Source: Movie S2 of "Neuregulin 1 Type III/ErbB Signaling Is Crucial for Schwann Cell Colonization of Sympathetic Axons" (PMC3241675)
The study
The authors explant superior cervical ganglia (sympathetic ganglia) from mouse embryos onto collagen gels and film them, to study the behaviour of the ganglion's own Schwann cells and axons in culture and to test what ErbB receptor signalling and its ligand Neuregulin 1 do there.

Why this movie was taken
It is part of the basic description of the explant assay, with no inhibitor. The ganglion is from an embryonic day 18.5 mouse and is kept in serum-free medium with nerve growth factor (NGF, 30 ng/ml), used to support nerve growth. Imaging starts at day 1 in vitro. The single panel is greyscale and appears to be transmitted light; no fluorescent marker is stated for this movie, so cell types are not labelled by colour. Frames are 30 min apart; the caption gives a duration of 2 days, although the 80 frames at this interval cover about 40 h. No clock is printed. Scale bar 100 µm.

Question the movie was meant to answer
What happens at the explant and in the surrounding gel over time in the presence of NGF?

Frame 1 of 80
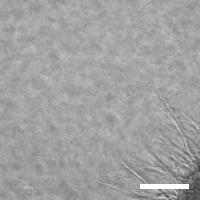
The superior cervical ganglion packs sympathetic neurons together with their Schwann cells (including satellite glia) and some fibroblasts. In the embryo, its neurons send axons to targets that secrete NGF; NGF acts through the receptor TrkA to keep these neurons alive and promote axon growth. Schwann cells normally travel and multiply along such axons, drawing on axonal Neuregulin 1, which signals through ErbB2/ErbB3. Here the ganglion has been cut from its targets and blood supply and set on collagen, with NGF supplied in the medium. With no inhibitor present, the movie asks what leaves the explant, in what order, and whether glia need axons as tracks.

After a day in culture, outgrowth has begun but is still short. The dense explant, too thick to transmit much light, sends a fan of straight, mostly unbranched processes into the collagen, the longest reaching roughly 150–200 µm. Their radial spread suits neurons extending axons into open gel with NGF on all sides. Some of the thicker ones may be axon bundles or elongated Schwann cells, since transmitted light alone cannot separate these. Rounded contours crowd the explant margin, possibly cells poised to leave, but the gel beyond the fan holds no clearly recognisable migrating cells yet.

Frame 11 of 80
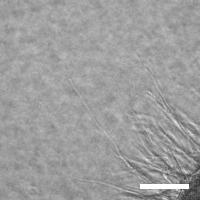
Over these 5 hours the sympathetic neurons keep extending axons while thicker elements fill in behind them. One very thin process now runs far past the rest, its visible tip about 200 µm beyond the stout segment that marked this path at the start. Part of it may have been there earlier but too faint to see, so this overstates growth. Other leading tips gained roughly 50–100 µm, or 10–20 µm/h, compatible with NGF-supported growth cone advance through collagen.

The stout segment on that longest path barely moved outward, so the thin axon seems to lead. The thicker portions may be axon bundles, or Schwann cells lying along axons. Nearer the explant, the fan becomes crowded, and several strands end in broad, blunt, shifting fronts about midway through the interval. These could be splayed growth cones or the leading edges of emerging cells. No cell body has clearly separated from the strands, so glial migration remains unproven.

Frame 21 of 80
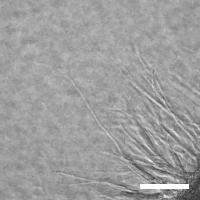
Axons keep leading the outgrowth, and the first good candidate for a migrating cell now moves behind them. One upper strand gains about 70 µm and the lowest long process about 45 µm, roughly 9-14 µm/h, still a plausible pace for NGF-supported growth cones. The longest process gains little clearly visible length but becomes more distinct along its shaft, perhaps because follower axons have joined it or a glial process has spread along it; a focus shift could contribute. Its stout base still hardly advances, while a new thin process diverges there. The upper and lowest strands now fork, through branching or through bundled axons separating.

Within the fan, an elongated, spindle-like body becomes distinct in the second half of the interval and shifts outward along its strand by about 40 µm in 2 h, near 20 µm/h. A broad, rounded front ahead of it spreads briefly, then collapses. This suits a bipolar Schwann cell probing ahead, but a fibroblast or a thick axon bundle remains possible.

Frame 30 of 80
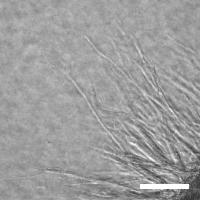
The sympathetic neurons are still driving the outgrowth, and advance is uneven from axon to axon. One upper strand extends roughly 100 µm, most of it in the first 3 hours, then its visible tip stalls. Such spurts and pauses are common in growth cones negotiating a matrix, though a faint tip could hide some of the path. The longest process barely advances, so continued NGF does not make every axon elongate at once. New thin processes enter the gel between established ones, and a very fine extension now runs beyond the lowest strand.

Behind these tips, thick elements occupy more of the fan. Near the longest strand's base, thickening has moved about 40 µm along the diverging process noted earlier, compatible with followers using an existing track: more axons, or Schwann cells. The earlier spindle candidate shows no sustained outward travel; it becomes hard to tell from neighbouring parallel strands, which weakens the case that it was migrating. No cell has clearly detached.

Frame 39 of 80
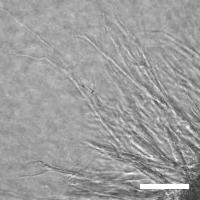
The sympathetic neurons resume fast extension along the longest strand, which had almost stalled, so its pause was temporary rather than the end of its growth. Beyond its old visible tip it now divides into two thin processes, from true branching or from bundled axons separating. One gains roughly 80–100 µm; the other reaches the edge of the field, about 150–190 µm farther. The longer one appears quite suddenly in the second half of the interval, so part was probably already there, too faint to see. Elsewhere growth stays uneven: the neighbouring upper strand bends and gains only about 25 µm, and the lowest strand's stout front moves little. Its fine extension, however, becomes distinct as a thin, curved process that leaves just behind that front and nears the edge of the field, so thin axons again run ahead of the thicker part.

Midway along the longest strand, a small kinked structure appears and stays put, where a side process converges on it. It could be a follower growth cone contacting the bundle or a small cell settled there. Thick elements behind keep filling in, and the diverging process near its base is stout farther out, but no travelling cell body can be followed.

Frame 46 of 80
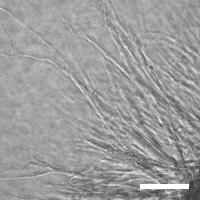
The sympathetic neurons are widening their territory by adding axon tips as well as lengthening existing ones. On the longest strand, the shorter of its two processes reaches the edge of the field, and a side process about 60 µm long now leaves it right where its tip stood 3.5 hours ago. A growth cone that splits or leaves a branch at a pause point would explain this, though a follower axon parting from the bundle there would look the same. The bent upper strand drops its sideways tip and continues outward about 35–40 µm, while its lead splays, suggesting a growth cone re-choosing its path. The lowest strand's fine extension thickens all the way to the edge, probably as more axons join it, and its stout front breaks into several thin tips.

Behind them, the kinked structure stays put while fine processes extend past it. The stout diverging strand near the base hardly advances, and faint new processes enter the gel beside it. Midway along the fan, a compact dark body becomes distinct and holds its place, perhaps a cell settled among the axons. No cell body can be followed outward, so axons still clearly lead.

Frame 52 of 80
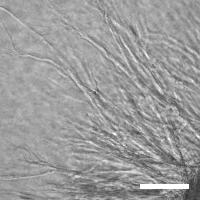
The sympathetic neurons continue to lead the outgrowth, and two good candidates for cells following them now appear. On a strand toward the upper part of the fan, a dark spindle-shaped element becomes compact and distinct, then shifts outward roughly 25 µm over the last 1.5 h or so. On the longest strand, a dark element behind the kinked structure moves about 30 µm outward in 1.5-2 h and merges with it. Their shape, pace and alignment suit Schwann cells using axons as a track, but fibroblasts, follower growth cones or thickened bundles could look similar, and the paths followed are short.

Ahead, the previously bent upper strand gains about 45 µm and reaches the edge of the field, near 15 µm/h, so its re-routing did not end its growth. Fine processes beyond the kinked structure lengthen while it stays in place, so the kink itself looks more like a junction that followers reach than a travelling cell. The stout diverging strand near the base has splayed into several thin processes, the longest about 60 µm farther out, suggesting bundled axons separating. Closer to the explant, irregular rounded contours appear between strands; these could be emerging cells, but none can be followed.

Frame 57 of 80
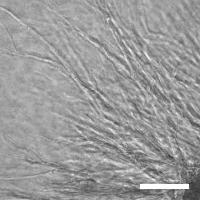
The sympathetic neurons are still extending axons at the free edge, while the strands behind take on more thick, dark, elongated elements, as expected if Schwann cells are settling onto them. On the longest strand, the kinked junction smooths into a spindle-like thickening whose dark leading end moves about 30 µm outward toward the fork. That is near 12 µm/h, a plausible pace for a glial cell sliding along axons, though follower axons joining the bundle would also thicken it. Ahead of it, a smaller, fainter swelling passes the fork and moves about 30 µm along the longer branch in the last hour, a speed that fits a follower growth cone better than a glial cell body. Dark segments also become distinct on the upper strand, but these appear in place rather than arriving.

The earlier upper spindle candidate does not continue: it stops, then loses contrast, so its short run is weaker evidence of migration than it seemed. The rounded contours near the explant likewise give way to radially aligned elements without a traceable exit.

At the edge, one branch of the lower fork and the processes beyond the kink each gain roughly 25–35 µm, so axons still lead.

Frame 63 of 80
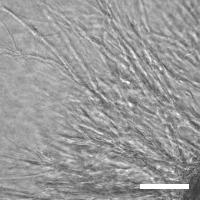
A spindle-shaped body now travels outward along an axon strand, the clearest sign so far of a cell using axons as a track. On the lowest strand, a dark, tapered body gathers into a compact spindle and slides about 30 µm outward in 2.5 h, near 12 µm/h, on a process that was already there. Its bipolar shape, steady pace and alignment fit a Schwann cell, though a fibroblast is not excluded. Ahead of it the same strand, which had lagged, sends a thin process about 50 µm farther, to the edge of the field, so the axon still leads.

On the longest strand, the small swelling that had passed the fork keeps moving along the longer branch, covering roughly 65 µm in 2 h, then stops as a compact dark body about 80 µm past the fork. At about 30 µm/h, as fast as the quickest axon tips here, it is probably a follower growth cone, but a small migrating cell is possible. The process leaving the former kink becomes a distinct, nearly continuous strand reaching far into the gel, through new growth, added follower axons or both.

Nearer the explant, elongated elements shift and change contrast without a traceable exit. A dark spindle midway along the fan holds its place, perhaps a settled glial cell.

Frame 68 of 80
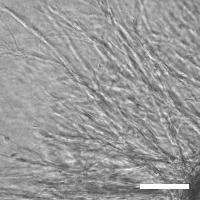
The zone behind the axon tips, which had been creeping outward, now surges: the gap between the long strands fills with blunt, parallel elements whose outer margin moves roughly 30-45 µm outward, well over its earlier average of about 5-6 µm/h. Follower axons would do this, and so would Schwann cells migrating along them; the thicker, darker elements favour some glial contribution but do not prove it.

On the lowest strand, the spindle-shaped body keeps its form and slides another 25-30 µm outward, near 11 µm/h, so its travel is sustained and hard to explain by focus or bundling alone. A second dark body farther back on the same strand holds its place. Beside them, a ruffled, changing front crosses the gel about twice as fast, covering roughly 60-65 µm to near the edge of the field, where it splays and then shows two compact bodies. It could be a large growth cone or a motile cell; its shape changes too much to choose.

The compact swelling on the longest strand stays put and flattens into the bundle, while thickening creeps on ahead of it. The lower fork thickens in place. Near the explant, a broad spindle-shaped element becomes distinct among the strands, probably a cell body, but its arrival cannot be traced.

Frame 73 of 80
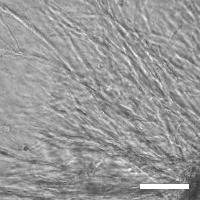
The spindle-shaped body on the lowest strand continues its run, moving about 40 µm to the edge of the field, near 16 µm/h. It has kept its tapered form and stayed on the same strand since it first became distinct, as expected of a Schwann cell following an axon. Behind it another dark body becomes distinct on the strand, so several cells may be using the same track.

The ruffled front beside it does not continue outward. A compact body now lies about 20-30 µm back toward the explant from where the front had reached, probably the same element retracting and rounding; a second, bright and rounded body is left at the edge of the field. Cells that probe, retract or die would all give this picture.

Elsewhere the crowd mostly consolidates. The outer margin of the blunt parallel elements gains only about 10 µm, so the previous surge was a burst. On the longest strand, several compact dark elements gather just before the fork and one begins to shift outward. The fine side process at the lower fork becomes traceable to the edge, by growth or thickening. Toward the upper fan, a thin process crosses between radial strands and persists, so not all outgrowth follows existing tracks. The broad spindle near the explant stays put, consistent with a settled cell.

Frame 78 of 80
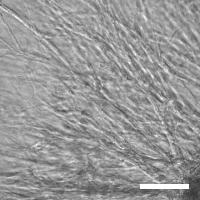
Neurons now send fine axons into the gel that was still open between the long strands, while compact, cell-like bodies become more numerous behind. Ahead of the blunt parallel elements, thin processes reach roughly 25–35 µm farther, and other faint, nearly parallel processes cross the same sector. The blunt margin itself gains little, so thin axons again precede the thicker growth.

On the longest strand, the dark element that had gathered before the fork passes it and its leading edge moves about 40 µm outward in 2 h, near 20 µm/h, so followers are now travelling on this strand as well. A Schwann cell or a cohort of follower axons would fit. Within the fan, several short, dark oval elements become distinct among the strands, and two compact bodies appear nearer the explant late in the interval. They are probably Schwann cell bodies on axons, but they emerge in place, so focus changes or local rounding remain possible, and no division is seen.

A bright, irregular structure forms just behind the small dark body near the lowest strands, on its explant side. The two lie side by side for about an hour or more before the dark body is lost. A rounded cell spreading or breaking up is possible, as is a second object beside it.

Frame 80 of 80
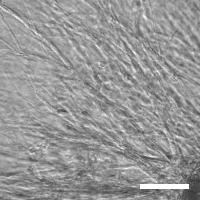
Over this final hour, the outgrowth is mostly rearranging along existing paths. Ahead of the blunt parallel elements, a curved axon-like process becomes distinct for roughly 50 µm, but a faint trace was partly there already, so thickening may contribute more than extension. Two dark oval bodies behind it keep their places, as settled Schwann cells might. On the longest strand, the longer branch is now stout from the fork outward, with a blunt inner end at the fork. This is where a dark element passed in the preceding hours, so a cell or a cohort of axons probably now lies along the branch.

The bright structure near the lowest strands broadens to about 40 µm and turns granular, so a cell breaking up is now as plausible as one spreading. The compact bodies nearer the explant do not persist clearly.

Overall, with NGF, axons lead and thicker, cell-like elements fill in behind, a few of them visibly travelling along strands already laid down. That fits glia using axons as tracks, though this movie carries no marker to identify them.

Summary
Sympathetic neurons in the ganglion extend axons into collagen, with NGF acting through TrkA, as known from other work. At the start (day 1 in vitro), they have sent out a short radial fan, reaching about 150-200 µm. By 14.5 h the longest strands extend roughly 350 µm or more, and thicker elements crowd their bases. Growth is uneven: visible tips mostly advance 10-20 µm/h, with pauses, resumptions and forks. By 19-25.5 h several strands reach the field edge, and side processes add new tips.

Spindle-like bodies follow. One moves about 40 µm within the fan at 8-10 h, then settles; more become distinct from about 25 h. The clearest slides roughly 95 µm along the lowest strand between 28.5 and 36 h, near 13 µm/h, on an axon already in place. Between 31 and 33.5 h the blunt zone between strands surges 30-45 µm, then largely consolidates. By 38.5-39.5 h, fine axons cross most of the remaining gel and dark oval bodies lie among the strands. Schwann cells following axons probably explain much of this filling, but later axons joining bundles contribute too.

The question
With NGF, the explant sends axon-like processes into the gel first, and a denser network with thicker, cell-like elements fills in behind. Axon outgrowth is clear (frames 1, 30, 52 and 80). Travel of cell-like bodies along axons is also visible: the spindle on the lowest strand (frames 58-73), and faster elements on the longest strand (frames 55-61 and 69-77) that may instead be follower axons. None can be traced back to its exit from the explant.

The movie has no cell marker, but other evidence favours glia. In the study's companion S100-GFP recording, labelled glia lie aligned in the same zone behind the axon tips. In similar NGF-treated explants, S100-positive Schwann cells associate with axons, and blocking proliferation leaves axons with hardly any cells (PMC3445819). A companion recording with an ErbB inhibitor shows fine outgrowth still spreading but few thick spindles; its ganglion is younger and its imaging starts a day later, so it only hints that ErbB signalling is needed by the glia rather than by the axons. NGF dependence cannot be judged without a no-NGF culture.

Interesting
First, the longest strand nearly stalls, then divides, and a side process later leaves it where a tip had stood (frames 30-46). Pausing growth cones may seed branches, widening the neuron's territory. Confidence is low to moderate, because bundled axons could simply separate. Sparse labelling of single neurons with membrane GFP would decide.

Second, sustained travel and the surge of the thicker zone come more than a day after the first axons (frames 58-73). Glia may need enough axons, or enough glia: work on similar explants suggests that a certain number of Schwann cells must be reached before migration starts (PMC3445819). Follower axons arriving as a cohort could also make the surge. I am fairly confident of the travel and the burst, not of the cause. Filming a Schwann cell reporter with a separate axon label, with and without early block of proliferation, would test this.

Third, a motile, ruffled element near the lowest strands runs outward at nearly 30 µm/h and then apparently turns back and rounds up, and a granular structure forms beside it (frames 63-80). It could be a cell that loses its track, or one that dies; nuclear debris is found along axons even in control explants (PMC3445819). Confidence is low, since these may be different objects. Live caspase-3/7 and nuclear dyes with a glial reporter would distinguish them.

